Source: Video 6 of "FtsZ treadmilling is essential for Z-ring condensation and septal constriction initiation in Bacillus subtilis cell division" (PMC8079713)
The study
The authors film the cell division protein FtsZ in live Bacillus subtilis and ask what its filament movement (treadmilling: growing at one end, shrinking at the other) does at each stage of division. FtsZ forms a ring (Z-ring) at mid-cell. Rod-shaped cells are stood upright in agarose microholes (VerCINI), so the whole ring lies flat in the image plane and is seen end-on.

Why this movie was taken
It is one of a set showing rings at different division stages; by its place in the set and the reviewers' comments, this one shows late constricting rings. Strain SH130 carries FtsZ-GFP at the native locus and lacks hag (no flagellar motility). No drug is mentioned. Grey level is FtsZ-GFP signal; brighter means more FtsZ. Four rings, apparently from separate cells, are shown side by side. Imaging was continuous, 1 frame per second; the printed clock runs 0 to 119 s. VerCINI movies were generally denoised and registered. The scale bar is probably 1 µm, as in the companion movies.

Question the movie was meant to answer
How is FtsZ distributed around the ring at this stage, and does it move or stay still over two minutes?

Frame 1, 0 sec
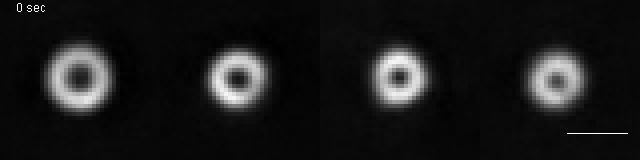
Each of these four *Bacillus subtilis* cells has packed FtsZ into a closed band around its division site, and the bands already look narrowed by constriction. FtsZ is a tubulin-like GTPase whose short filaments are tethered to the inner membrane face by FtsA and SepF. Known work shows that the filaments treadmill: subunits join one end and leave the other, so a filament travels around the circumference although each subunit stays put. Filaments condense into the Z-ring, which recruits the enzymes that build septal peptidoglycan; as the septum grows inward, the ring shrinks with its leading edge.

FtsZ-GFP reports filament density, and with the cells upright every part of the circumference is visible at once. If the bar is 1 µm, the bands measure roughly 0.53 to 0.71 µm across at their brightest line, against about 0.8 to 0.9 µm for an undivided cell, so the first cell is probably the least constricted. FtsZ covers the whole circumference without gaps, but not evenly. In the second cell it is densest at the lower left and about a quarter below the ring's average at the lower right; the other three bands vary less. The fourth ring's brighter centre is probably blur across a small opening, though cytoplasmic FtsZ could contribute. One frame cannot show motion; the test is whether those denser arcs travel, flicker in place or persist.

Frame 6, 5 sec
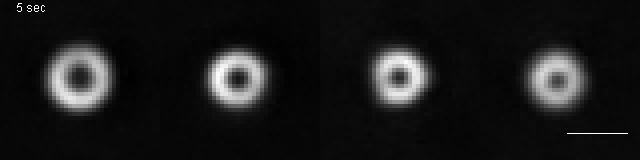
FtsZ filaments are redistributing within the closed bands, most clearly in the second cell. Its densest arc starts low on one flank and shifts about an eighth of a turn or slightly more clockwise over 5 s, while the thin sector behind it fills in. If the bar is 1 µm, that is roughly 0.25 to 0.3 µm along the membrane, or about 50 to 60 nm/s. Treadmilling in *B. subtilis* is known to run at a few tens of nm/s, so this shift probably reflects a surplus of filaments growing at their leading ends and shrinking behind, perhaps with some local gain. With many filaments overlapping in one blurred spot, unequal gain and loss in neighbouring arcs could look similar.

The first cell's bottom arc drifts the same way by a similar distance, toward the lower left. The third cell gains FtsZ at the upper right as its left flank thins. The fourth is weakly uneven too: its surplus passes from the top to the upper left, and its lower right stays thin. No gap opens, and 5 s is too short for constriction to show.

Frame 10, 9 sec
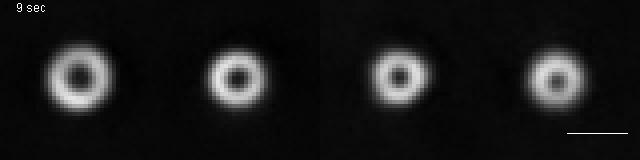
FtsZ filaments keep turning over within bands that stay closed, and the third cell shows it best. Its densest arc spans the top and one flank at 5 s. By 6 to 7 s FtsZ has thinned at the top while the flank stays dense, so the arc's centre shifts clockwise. By 9 s the whole band has dimmed by several percent and is more even. This is what a treadmilling filament group losing subunits at its rear would look like, but the shift is fast for treadmilling alone, so filaments probably also disassembled or lost their neighbours locally. A slight focus change could add to the dimming.

In the second cell, the arc that had travelled clockwise fades roughly in place. The first cell's denser arc stops drifting and settles at the bottom. In the fourth, FtsZ thins along the bottom while the upper left becomes the densest part. Local enrichments thus last only seconds, while total coverage persists.

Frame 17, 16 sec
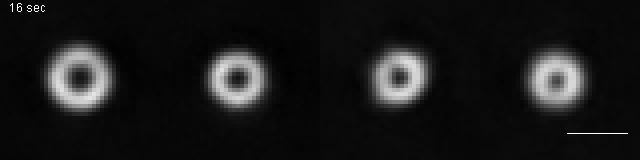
FtsZ in the first cell is splitting from one dense arc into two weaker ones. At 9 s the arc is centred at the bottom. Over the next 7 s its peak weakens and one edge extends anticlockwise onto the lower right flank while the other stays dense toward the lower left, leaving a slight dip between them; the thin top of the band fills in. The patch thus spreads rather than moving as a unit. Filaments treadmilling out of it in both directions would do this, as would local disassembly with new assembly elsewhere; the blurred signal cannot separate them.

In the third cell, FtsZ again becomes uneven: by 16 s it is densest on the upper right and thinnest on the upper left, so the evenness at 9 s was temporary. The fourth cell's upper-left surplus fades and its right flank gains slightly, with the bottom still thin, while the second changes little. All four bands stay closed. The first two rings are already slightly smaller, by roughly 8 nm in diameter since the start, which fits slow constriction.

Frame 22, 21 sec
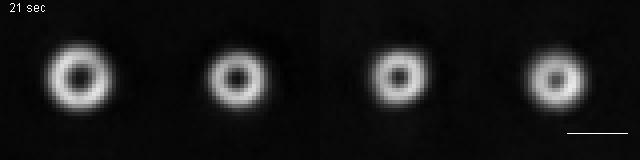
FtsZ in the fourth cell, until now weakly enriched at the upper left, is becoming concentrated on the opposite side of the ring. At 16 s its two flanks are about equally dense. From 18 s the right flank gains FtsZ, most strongly by 20 s, while the top and left thin. The enriched arc builds up largely in place, its densest part shifting only slightly clockwise by 21 s. Treadmilling filaments converging on that flank could produce this, as could new filaments assembling or binding there from the cytoplasmic pool. Because the opposite side dims, a slight tilt or focus change could contribute.

The second cell does much the same: from about 18 s FtsZ builds up on its lower right flank, reaching roughly 15% above the ring's average by 21 s, as the top and upper left thin. In the first cell, FtsZ stays dense along the lower right but also rises at the upper left, so filaments now favour two roughly opposite arcs, which fits redistribution better than one travelling patch. The third cell evens out again. All four bands remain closed, so even a small, well-constricted ring still exchanges or rearranges its filaments within seconds.

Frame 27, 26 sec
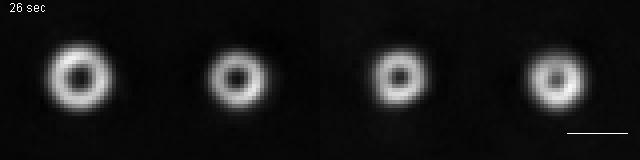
FtsZ filaments in the first cell now appear to travel in opposite directions around the same ring. The upper-left arc strengthens by 23 s, then its densest part edges clockwise toward the top. Meanwhile the lower-right arc weakens and shifts roughly a tenth of a turn anticlockwise, onto the right flank. If the bar is 1 µm, these shifts are roughly 20 and 45 nm/s, compatible with treadmilling. Opposed motion cannot come from the cell rotating or drifting, and it fits other work showing that FtsZ treadmills both ways around the division site, although uneven assembly and loss could mimic it.

In the second cell, the lower-right build-up continues to about a quarter above the ring's average by 26 s, the strongest surplus of the four. In the fourth cell, the dense arc stays centred on the right flank but broadens clockwise toward the bottom while the top thins by about a fifth; slight tilt remains possible. The third cell gains FtsZ at the bottom and loses it on the left flank. All four bands stay closed.

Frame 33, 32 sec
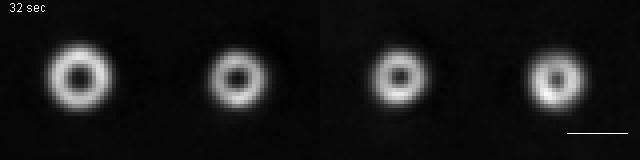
FtsZ in the fourth cell switches its main enrichment from one flank to another, mostly by loss and gain rather than by visible travel. The lower-right arc stays dense until about 28 s, then fades nearly in place, leaving the lower half almost even at 30 s. A new dense arc appears at the lower left at 31 s and sharpens by 32 s. Steady treadmilling of one patch across that distance would need over 100 nm/s, so filaments probably assembled, attached or bunched there as others disassembled, though clockwise-moving filaments could have fed it. Tilt cannot easily explain this left-right switch, but the persistently thin top could still reflect it.

In the second cell, the lower-right arc shifts clockwise to the bottom, roughly 35 to 40 nm/s if the bar is 1 µm, which fits treadmilling. The first cell's upper-left arc continues clockwise to the top as its band evens out, supporting directional motion there. The third cell's bottom enrichment grows to about a fifth above its average. All four bands stay closed, and by now each has lost roughly 5 to 15 nm in diameter since the start, so constriction is advancing while the filaments rearrange.

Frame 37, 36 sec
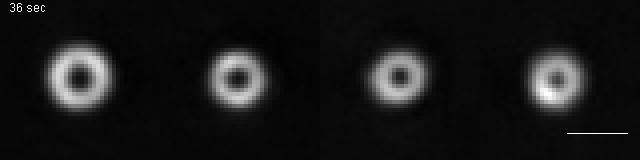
FtsZ in the third cell shifts its bottom arc clockwise to the lower left while the band loses some signal. The arc is dense at the bottom at 32 s and lies about 25 degrees further round by 36 s, roughly 30 nm/s if the bar is 1 µm, which a treadmilling filament group would do. Its contrast weakens but does not vanish, and the whole band dims by about 8%, so net filament loss, or a slight tilt or focus change, probably contributes.

The fourth cell instead holds its new lower-left enrichment almost in place for the whole interval, at nearly 30% above the ring's average, while its right flank thins. Treadmilling need not move such a patch: filaments leaving it can be balanced by arriving or newly assembled ones, or opposed filaments can overlap there. A persistent tilt could exaggerate the asymmetry.

In the second cell, the bottom arc weakens as FtsZ rises at the upper left, too far away for one patch to have travelled there. The first cell is only weakly uneven, thinnest at the lower right. All four bands stay closed.

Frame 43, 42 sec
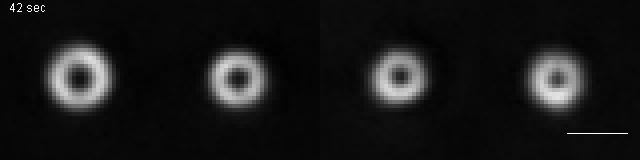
FtsZ filaments in the fourth cell now appear to treadmill anticlockwise as a group, opposite to the clockwise broadening seen there at 25 to 26 s. The dense lower-left arc that had held its place stays there until about 38 s, then shifts to the bottom by 40 to 42 s while the lower-left flank thins. If the bar is 1 µm, that is about an eighth of a turn, roughly 0.2 µm, or 30 to 40 nm/s over the whole interval, within the range expected of treadmilling. The arc also weakens, so some filaments were probably lost on the way. This mobility argues against a fixed tilt as the sole cause of the earlier asymmetry.

In the third cell, FtsZ builds up where the last shift ended: the lower-left arc rises from about 15% to 20% above the ring's average and stays put, while the upper right thins by nearly a fifth. In the first, FtsZ sharpens at the upper right by 38 to 40 s and then mostly stays put, suggesting local accumulation or bunching. The second keeps a weak upper-left surplus. All four bands remain closed.

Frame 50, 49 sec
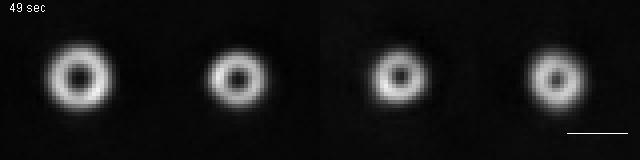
FtsZ in the fourth cell keeps drifting anticlockwise as its arc weakens, from the bottom at 42 to 43 s to the lower right by 49 s. If the bar is 1 µm, that is about 30 nm/s and continues the direction and speed of the previous interval, so a treadmilling filament group that sheds filaments is a reasonable reading. The previously thin top fills in and the band becomes nearly even, so local disassembly or unbunching with gain elsewhere also contributes. Recovery of the top further weakens a fixed tilt as the explanation for its earlier thinness, though a small focus or tilt change could contribute.

In the second cell, FtsZ accumulates on the left flank from about 46 s and is clearly concentrated there by 49 s, probably through local assembly or converging filaments. The third cell's arc stays at the lower left and strengthens further, to about a quarter above the ring's average, while the upper right remains thin. The first cell loses its upper-right enrichment and gains one at the lower right, probably too fast for one treadmilling patch. All four bands stay closed.

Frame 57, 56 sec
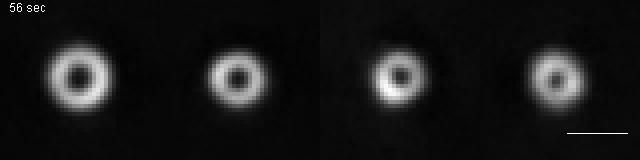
FtsZ in the third cell is piling up in one arc, producing the strongest asymmetry seen in this ring so far. The lower-left arc, which has been building in the same place for many seconds, rises from about 25% above the ring's average at 49 s to nearly 40% at 54 to 56 s, while the right flank thins by about a fifth. Its peak barely moves. Filaments treadmilling in from both sides could collect there, or filaments could be lengthening and bundling from the cytoplasmic pool as others disassemble opposite. The loss on the far side fits redistribution, although a slight tilt could exaggerate it.

In the first cell, the lower-right arc persists until about 54 s, then softens along the right flank. The second cell's left enrichment holds in place throughout. FtsZ in the fourth cell continues anticlockwise from the lower right onto the right flank as a modest surplus, and its bottom thins by 56 s. All four bands stay closed.

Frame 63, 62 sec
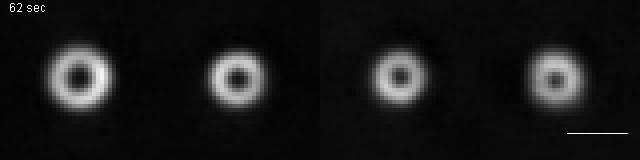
FtsZ in the third cell drains from the strong lower-left arc faster than it built up. The arc thins from about 57 s, and by 62 s only a modest surplus remains, about 15% above the ring's average. Its peak fades nearly in place, with no dense patch leaving in either direction, so filaments probably shortened, detached or unbundled there faster than they were replaced. Filaments treadmilling out both ways could also contribute, since the right flank and lower right recover. The pile-up was therefore temporary, not a fixed structure.

In the first cell, FtsZ instead concentrates on the right flank, sharpening from about 60 s. Its surplus moves anticlockwise from the lower right by roughly an eighth of a turn, or about 40 to 50 nm/s if the bar is 1 µm, compatible with treadmilling plus local gain. The fourth cell loses its right-flank surplus and is left denser toward the top. The second keeps its left surplus until about 60 s, then starts to even out. All four bands stay closed.

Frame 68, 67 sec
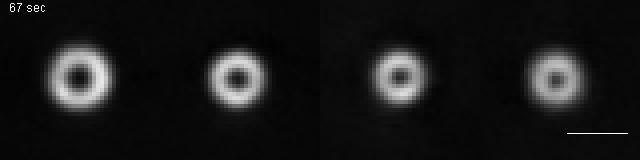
FtsZ in the third cell gathers into an arc again within seconds of the last one draining, now at the bottom of the band. The weak lower-left surplus left at 62 s gives way to a bottom arc that strengthens from 64 s and peaks slightly right of bottom at 66 s. If the bar is 1 µm, that anticlockwise shift of roughly an eighth of a turn or slightly more is about 40 to 60 nm/s, compatible with treadmilling. Some filaments from the earlier pile-up may therefore have left this way rather than all being lost in place. FtsZ also rises at the top by 66 to 67 s, leaving two opposed arcs; local growth or bunching at both would do this, but a slightly tilted ring can also look denser on two opposite sides.

In the first cell, the right-flank arc holds its place until about 66 s, then softens. The fourth cell loses its top surplus and becomes nearly even. The second trades its left surplus for a weak bottom one. All four bands stay closed, and each ring is now some 15 to 25 nm smaller in diameter than at the start, so constriction continues.

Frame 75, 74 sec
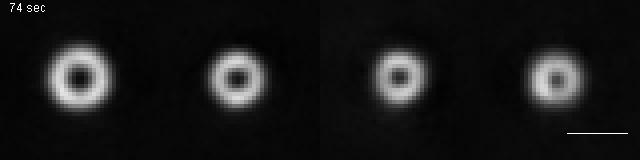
FtsZ in the fourth cell builds a new dense arc on the left and lower-left flank, starting from a nearly even band. The flank gains slightly by about 70 s, then strengthens quickly from 72 s to become the densest part of the ring at 73 to 74 s. It grows largely in place, with no dense patch travelling in, while the bottom and lower right thin modestly. Local growth or attachment of filaments from the cytoplasmic pool is therefore likely, although filaments treadmilling in from the rest of the ring could contribute. Enrichment also formed near here at 31 s, but one repeat does not establish a preferred site.

In the third cell, the bottom arc persists near its place, slightly right of bottom, as the left flank thins and the top stays weakly dense. The first cell loses its right-flank surplus and keeps a weak lower-left one, while the second holds a modest bottom enrichment through the interval. All four bands stay closed.

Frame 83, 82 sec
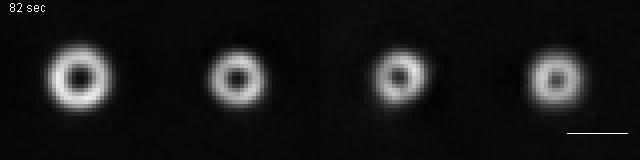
FtsZ in the third cell gathers into two opposed arcs while its band stays closed. At 74 s it is slightly denser at the top and bottom. The upper-right flank gains FtsZ from about 77 s and is more than 20% above the ring's average by 81 to 82 s, as the left flank thins and a weaker lower-left arc emerges. Both surpluses lie clockwise of where they began, by an eighth of a turn or slightly more, or about 25 to 35 nm/s if the bar is 1 µm. Treadmilling would fit, with added growth or bunching, but slight cell rotation could also move both together. The ring's outline also looks drawn out along the same diagonal, so a small tilt is a real alternative.

In the fourth cell, the left arc moves clockwise up the flank as it weakens, by about an eighth of a turn, or roughly 30 nm/s. The second cell's bottom arc shifts anticlockwise to the lower right by 80 s, also at a speed compatible with treadmilling. The first cell holds weak surpluses on the left and lower right. All four bands stay closed.

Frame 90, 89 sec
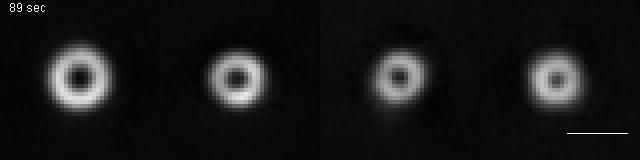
FtsZ in the third cell disperses from both opposed arcs, leaving a more even but dimmer band. The upper-right arc stays dense until about 86 s, then fades largely in place, and the lower-left arc softens over the next few seconds. The sparser left flank gains little and the band's average falls by about a tenth, so the lost filaments are not simply spread around the ring. Net shortening or detachment of filaments into the cytoplasmic pool probably exceeds new assembly here. Because two opposite arcs fade together, however, the cell settling out of a slight tilt, or a small focus change, could explain part of this.

In the second cell, FtsZ concentrates further at the lower right from about 84 s, sharpens to about 20% above average by 86 to 87 s and shifts clockwise toward the bottom at roughly 20 to 30 nm/s if the bar is 1 µm. Local growth or bunching, with some treadmilling, would fit. The first cell's surplus settles along the bottom, and the fourth changes little. All four bands stay closed.

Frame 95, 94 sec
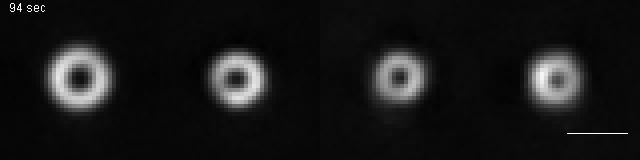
FtsZ in the fourth cell builds another dense arc on the left flank, reaching the strongest asymmetry of this ring in the recent intervals. From a nearly even band at 89 s, that flank gains FtsZ every second from 90 s to about 94 s, ending more than 25% above the ring's average. The arc brightens largely in place, its peak edging at most slightly clockwise, and no dense patch travels in. Filament growth, attachment or bunching there is therefore likely, with treadmilling filaments converging from both sides as an alternative. The right flank thins, so redistribution or a slight tilt could contribute.

This is the third build-up on this side, after about 31 s and 73 s, but each formed higher up the flank than the last, by about a fifth of a turn in all, and the intervals are irregular. A favoured region is possible, but chance or recurrent tilt is not excluded.

In the second cell, FtsZ drains from the left flank, to more than a quarter below average by 94 s, while the dense arc widens from the bottom onto the right flank. The third cell stays dim and gains FtsZ at the lower right, and the first evens out. All four bands stay closed.

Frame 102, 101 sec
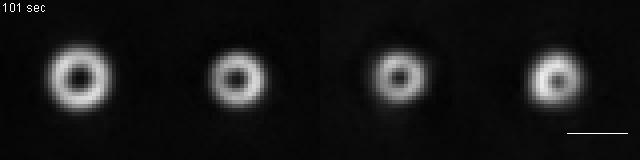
FtsZ in the fourth cell spreads out of its dense left arc, mainly clockwise over the top. The arc is sharpest on the left flank at 94 to 96 s. Its peak then softens as its leading edge advances past the top, so by 99 to 101 s a broad crescent runs from the top round to the lower left. If the bar is 1 µm, that edge covers about an eighth of a turn in 5 to 6 s, around 35 to 40 nm/s, as treadmilling filaments would. The lower-left edge hardly moves, although FtsZ just inside it thickens slightly, so new assembly beside the original patch may also contribute. The lower right thins to about a quarter below average, so slight tilt could still exaggerate the asymmetry, but the changing shape is not explained by a fixed one.

The second cell becomes just as lopsided: FtsZ stays about a fifth above average on the right flank and about a quarter below it on the left through 101 s. In the third, the lower-right arc strengthens to about 98 s, then fades as a weak upper-left one appears. The first holds weak surpluses at the upper left and lower right. All four bands stay closed.

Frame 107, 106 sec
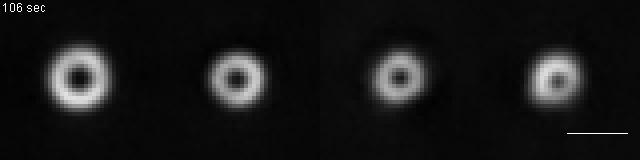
FtsZ in the first cell shifts its surplus clockwise along the lower half of the band, as a treadmilling filament group would. The dense arc stays at the lower right until about 103 s, then its peak passes to the bottom by 104 to 105 s, and by 106 s the enrichment reaches the lower left while the lower right softens. If the bar is 1 µm, an eighth of a turn or slightly less is roughly 35 to 50 nm/s over the whole interval. The contrast is modest and most of the shift falls within about 3 s, so local loss on one side and growth or bunching on the other probably contributes.

In the fourth cell, the broad crescent from the top to the lower left slows its spread and the band dims somewhat, suggesting that filaments are now lost there a little faster than they are replaced. The persistently thin lower right still leaves slight tilt possible. In the second cell the strong right-left imbalance relaxes: the right flank softens and the sparse left flank refills. The third loses its weak upper-left surplus and starts to gain at the lower left. All four bands stay closed.

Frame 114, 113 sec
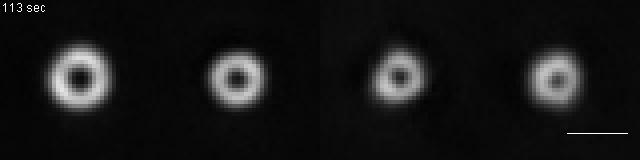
FtsZ in the fourth cell drains from its left side, leaving a much weaker asymmetry. The broad crescent first narrows back onto the left flank, which sharpens to about 30% above the ring's average at 109 to 110 s as the top thins. The flank then fades largely in place, fastest from 111 to 112 s, and the lower right and bottom fill in. No dense patch leaves in either direction, so filaments probably shortened, detached or unbundled there, with some gain elsewhere. The recovery of the lower right makes a fixed tilt unlikely as the cause of its thinness, although a small tilt or focus change could contribute.

In the third cell, FtsZ instead builds up at the lower left from about 108 s and is clearly concentrated there by 112 to 113 s, close to its 56 s pile-up but weaker. It brightens nearly in place, which suggests local growth, bunching or converging filaments. The first cell's lower-left surplus edges further clockwise, and the second evens out, with a brief lower-right enrichment near 110 s. All four bands stay closed.

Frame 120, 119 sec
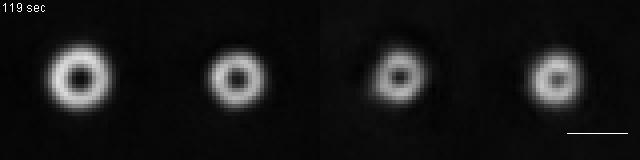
FtsZ in the first cell continues clockwise: its lower-left surplus moves up onto the left flank by about 117 s and weakens by 119 s. If the bar is 1 µm, a shift of up to an eighth of a turn is roughly 30 to 50 nm/s. It extends the clockwise shift seen from 103 to 106 s, so a treadmilling filament group is a reasonable reading, although uneven gain and loss could contribute.

In the third cell, the lower-left pile-up weakens from about 114 s and its surplus passes anticlockwise to the bottom by 118 s, much as its 56 s counterpart did; filament loss in place plus some treadmilling would fit. The fourth cell keeps modest enrichment at the top and left with a thin right flank, while the second is nearly even.

Over two minutes, then, FtsZ keeps these constricting bands continuously covered while local density shifts, builds and disperses within seconds. Individual filaments are not resolved, so treadmilling remains an inference. All four rings also narrow steadily: if the bar is 1 µm, their diameters shrink by roughly 27, 38, 43 and 49 nm from the first to the fourth cell, about 13 to 25 nm/min, as expected of a septum growing inward beneath a turning-over FtsZ band.

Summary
FtsZ polymerises into short membrane-tethered filaments that, in other work, treadmill around the division site. In *B. subtilis* the Z-ring recruits the septal wall enzymes, but these move independently of treadmilling, which becomes dispensable once constriction has begun (PMC10994842). In these four cells, FtsZ keeps closed, already narrowed bands covered from 0 to 119 s, while local filament density rearranges within seconds. Some dense arcs travel: clockwise in the second cell at 26–32 s, anticlockwise in the fourth at 38–54 s, and clockwise in the first at 103–117 s. If the bar is 1 µm, most move at roughly 20–60 nm/s, compatible with treadmilling. Other arcs build nearly in place, as in the third cell (about 38–56 s) and the fourth (72–74 s and 90–94 s). Local growth, bunching or converging filaments could build these arcs, and shortening, detachment or unbundling could disperse them. Meanwhile all four rings constrict steadily, losing roughly 27–49 nm of diameter in two minutes.

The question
The movie answers this partly. It clearly shows FtsZ around the whole circumference as a continuous but uneven band: every frame shows closed rings, nearly even in the fourth cell at 89 s and strongly asymmetric in the third at 56 s and the second at 94–102 s. FtsZ is also not static. Arcs shift, appear and disperse throughout, for example in the first cell at 21–26 s and 103–106 s and in the fourth at 38–54 s. What remains unclear is how single filaments move. Overlapping filaments are unresolved, so treadmilling is an inference, and slight tilt or focus change could cause part of some brightness changes. The arc speeds are rough estimates.

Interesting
1. FtsZ enrichments recur in similar regions: the third cell's lower left (56 and 113 s, both then giving way to a bottom arc) and the fourth cell's left half (about 31, 73 and 94 s, each higher up the flank). This could mean favoured sites, perhaps where anchors or septal wall are uneven. Low confidence: few events, the fourth cell's sites differ by about a fifth of a turn, and tilt could recur. Test: longer movies with labelled FtsA or new wall, compared with randomised arc positions.

2. FtsZ surpluses move in opposite directions within one ring (first cell, about 12–35 s: one branch anticlockwise along the right side, another clockwise over the top). Oppositely treadmilling filaments could meet and pile up. Moderate confidence in the opposed shifts, low in the cause. Test: sparse single-molecule labelling, and PC190723, which arrests treadmilling within seconds (PMC10994842).

3. All four rings narrow, at about 13, 20, 22 and 25 nm/min from the widest to the narrowest, whereas fully open rings in the companion movie of mature and early constricting rings hold their diameter. FtsZ signal behaves differently: the first band keeps it, the second and fourth lose about a tenth and the third about a quarter. Constriction thus proceeds with or without net FtsZ loss, which fits work in which late rings finish division after the cytoplasmic FtsZ pool is depleted (PMC7921118). High confidence in the narrowing, low in a link between size and rate (four cells) and in filament loss, because bleaching or defocus could contribute. Test: more rings followed to closure, with bleaching controls and z-stacks.

